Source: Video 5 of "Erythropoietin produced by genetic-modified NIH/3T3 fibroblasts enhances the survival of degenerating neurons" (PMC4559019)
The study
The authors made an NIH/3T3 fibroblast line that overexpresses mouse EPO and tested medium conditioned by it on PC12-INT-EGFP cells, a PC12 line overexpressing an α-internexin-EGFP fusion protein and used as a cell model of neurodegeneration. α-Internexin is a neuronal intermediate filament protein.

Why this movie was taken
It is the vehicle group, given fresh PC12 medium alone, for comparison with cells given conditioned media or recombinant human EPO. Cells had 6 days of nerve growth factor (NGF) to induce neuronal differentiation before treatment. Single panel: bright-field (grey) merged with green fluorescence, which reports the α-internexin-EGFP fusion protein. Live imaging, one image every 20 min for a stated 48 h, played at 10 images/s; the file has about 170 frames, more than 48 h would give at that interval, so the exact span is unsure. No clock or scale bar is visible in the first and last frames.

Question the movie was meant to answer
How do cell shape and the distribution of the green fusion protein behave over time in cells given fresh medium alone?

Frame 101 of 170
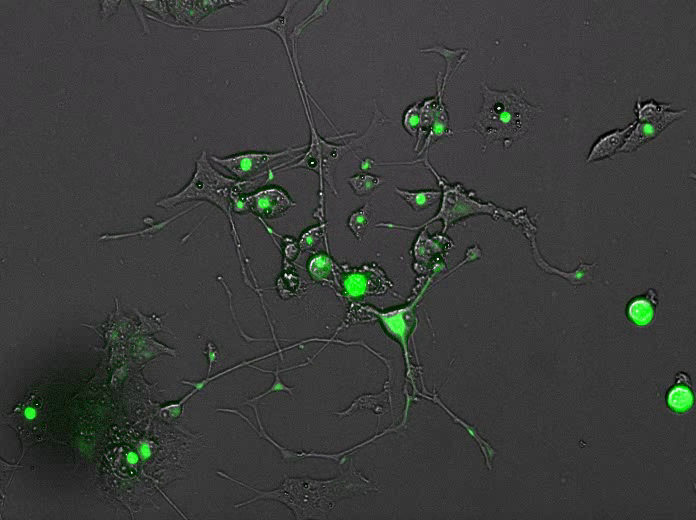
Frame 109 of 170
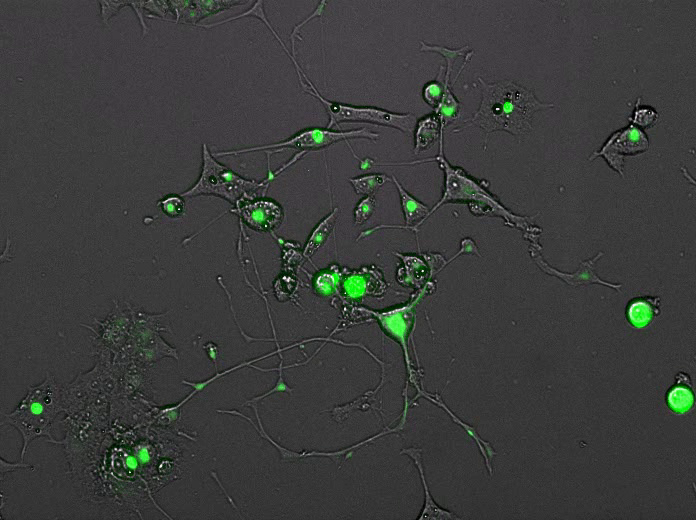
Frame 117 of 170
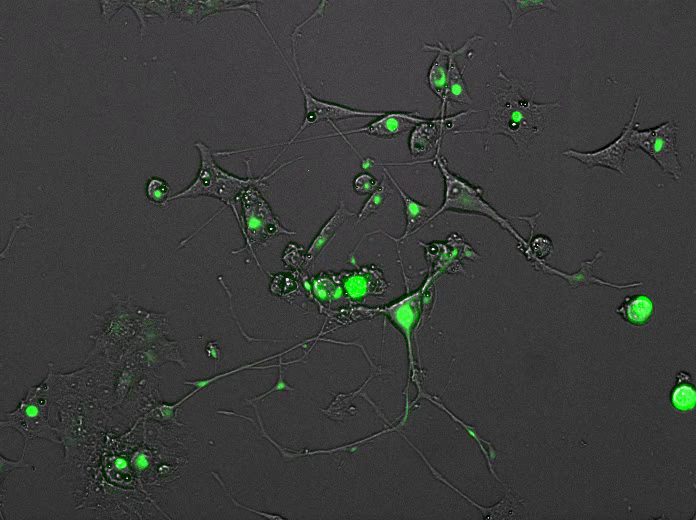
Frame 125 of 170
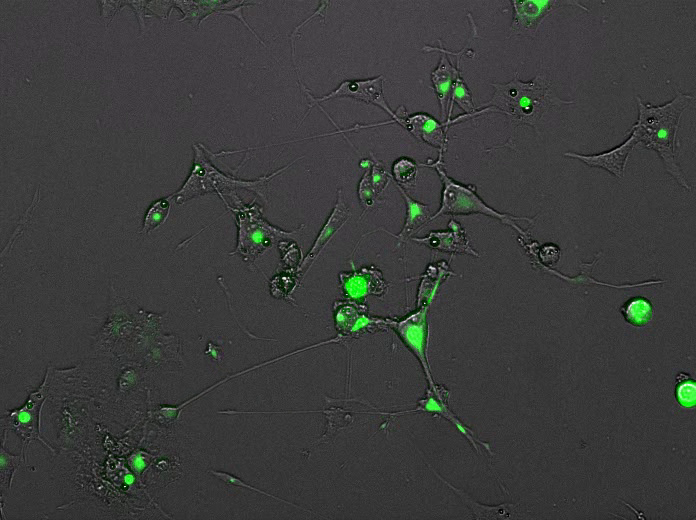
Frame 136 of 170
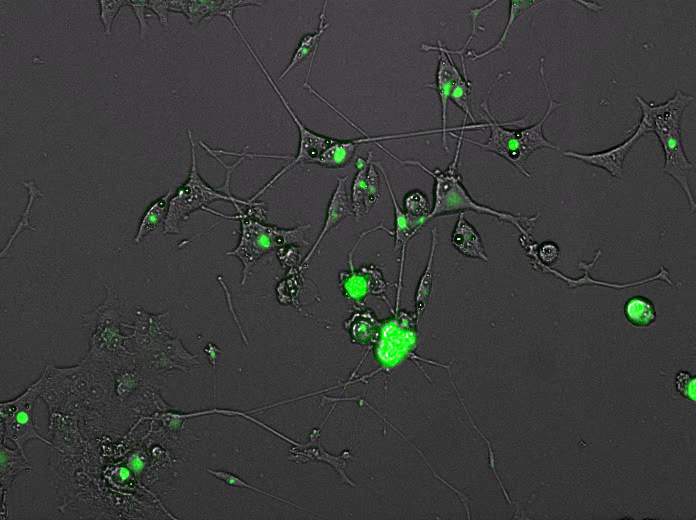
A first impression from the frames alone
A cell round for about 33 h respreads as a neurite tip reaches it. Seen: the heavily fluorescent cell stays round from about frame 49 to 150. The rightward neurite, whose tip carries a small fluorescent spot and pauses for hours, extends again after about 101 and lies beside the sphere by 144. The cell flattens into a polygon with pointed processes by 154 and is still spread at the end. Inference: the neurite may supply an adhesive foothold or contact signal. Prolonged rounding was therefore reversible and is a poor death marker here.

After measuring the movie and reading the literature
Long-rounded cell flattens on meeting a neurite
One cell that sat as a ball for about 30 hours moved onto a nerve-like fibre and flattened within 20 to 40 minutes, but four other round cells touching fibres stayed round, and another flattened with no fibre touching it.

The cause is untested, and the count runs against it: of five round cells seen touching or lying among neurites, one flattened (the target) and four did not. This is a hand count of cells noticed, with no viability dye.

The event itself is real. A cell with bright alpha-internexin-EGFP crawls in from the right, rounds at frame 48 and is tracked as a ball until 146. Its centre hardly moves between 61 and 142, though it turns and carries a granular bleb around its edge. At the stated 20 min this is about 33 h; if the file spans 48 h it is about 28 h.

The first reader's sequence needs a correction. The neurite's leader had already passed above the cell by 113-115, nearly touching the bleb, and its shaft then lay mostly 11-17 px above the green edge through 146. The cell made the last move: between 146 and 147 it shifted about 18 px onto the shaft and by 148 it was flat with processes. Fixed debris and the neighbouring sphere did not move. It was still spread at 170.

For a role of contact there is the tight timing in this one cell, and one neighbouring sphere without a neurite that stayed round, partly outside the frame. Against it, the target was changing earlier: the bleb had gone by 127, protrusions appeared on the far side at 133-142 and the displayed green sum had fallen by about a third by 133, though this signal is partly saturated. Another cell in this movie flattened at 30, 33, 37 and 43 with 23-53 px between it and the nearest other structure. So contact is not required for flattening after brief rounding; no cell was seen to end a 30 h rounding without contact, so that comparison is missing.

My reading is that a live, weakly attached cell recovered mainly by itself and anchored beside a neurite, which may have helped the last step. A mitosis-like arrest cannot be excluded without a DNA marker, because the green ball is the protein aggregate.

The source paper's Fig. 2 legend describes dying cells as rather spherical, but scores survival with PI and Hoechst, so its survival result is untouched. One cell shows only that a round shape for about 30 h need not mean death. The stills of these movies, Fig. S3, could not be opened. PC12 recovery from death-like states is already published. This is one unrepeated example of a known kind.

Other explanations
1. Neurite contact supplied the foothold or signal (first reader's idea). For: tight timing in 1 cell; the one neighbouring sphere without a neurite stayed round, though it is cut by the frame edge. Against: only 1 of 5 round cells seen touching or lying among neurites spread; the other 4 (dim cell on the same neurite 117-170; S1; S4; S2) did not. Their viability is unknown and the S4 contact lasted only about 6 frames. The shaft also lay near the target for about 30 frames without effect. About 35%.
2. Mitosis-like arrest ended by slippage. For: abrupt rounding, long arrest, one cell emerges. Against: no DNA marker, and the green ball is the protein aggregate, which Figs 3 and 4 show beside the nucleus. About 7%.
3. Passive displacement onto the neurite by fluid or floating debris (a shadow passes at 148). Against: local debris and the neighbour do not move. About 3%.
4. Identity swap, splice or focus. Against: the same bright ball and granules continue through 145-149. Under 1%.

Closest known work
Nearest: PMC8910107 (opened in passages): NGF-differentiated PC12 cells lose neurites and show death-like injury in ethanol, then recover with new neurites after washout. Same: reversible death-like shape in PC12 cells. Differs: toxin applied for hours and removed. What is left as new is one untreated-vehicle cell that stayed round about 30 h and then flattened on a neurite.
PMC10165398 (opened in passages): partial adhesion loss rounds interphase HeLa cells, which remain viable and respread on a substrate. Differs: enzyme-induced, new surface.
PMC3428284 (opened in passages): same cell model; aggregates and drug-induced disaggregation; no respreading in the passages read.
PMC7227003 (abstract only): suspension-type PC12 cells adhere poorly to uncoated surfaces. Background for weak adhesion; which PC12 type was used here was not checked.
PMC3006339, PMC2834648 (abstracts only): slippage after drug-induced mitotic arrest; relevant to rival 2 only.

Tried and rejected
First automatic search (dark-halo rule) missed the visible S1 sphere, so its negative was discarded. The looser search found the target, its neighbour, the central mass and the S1 sphere but missed S4, so no rate of respreading is given; the 1 of 5 is a hand count of cells noticed, not a sample.
Post-contact texture area: rejected, the neurite merges with the mask, and a few earlier frames merge too.
Automatic gap before 118: rejected, halo and bleb are picked up; judged by eye.
Green ball as nucleus: rejected.
Central bright mass in contact with neurites (to 170): left out of the count as a blebbing body of uncertain viability; counting it would make 1 of 6. Upper-right cell rounding at 68: left out because it seems to divide before spreading.
Test not possible here: spreading time after controlled contact with a viability dye.

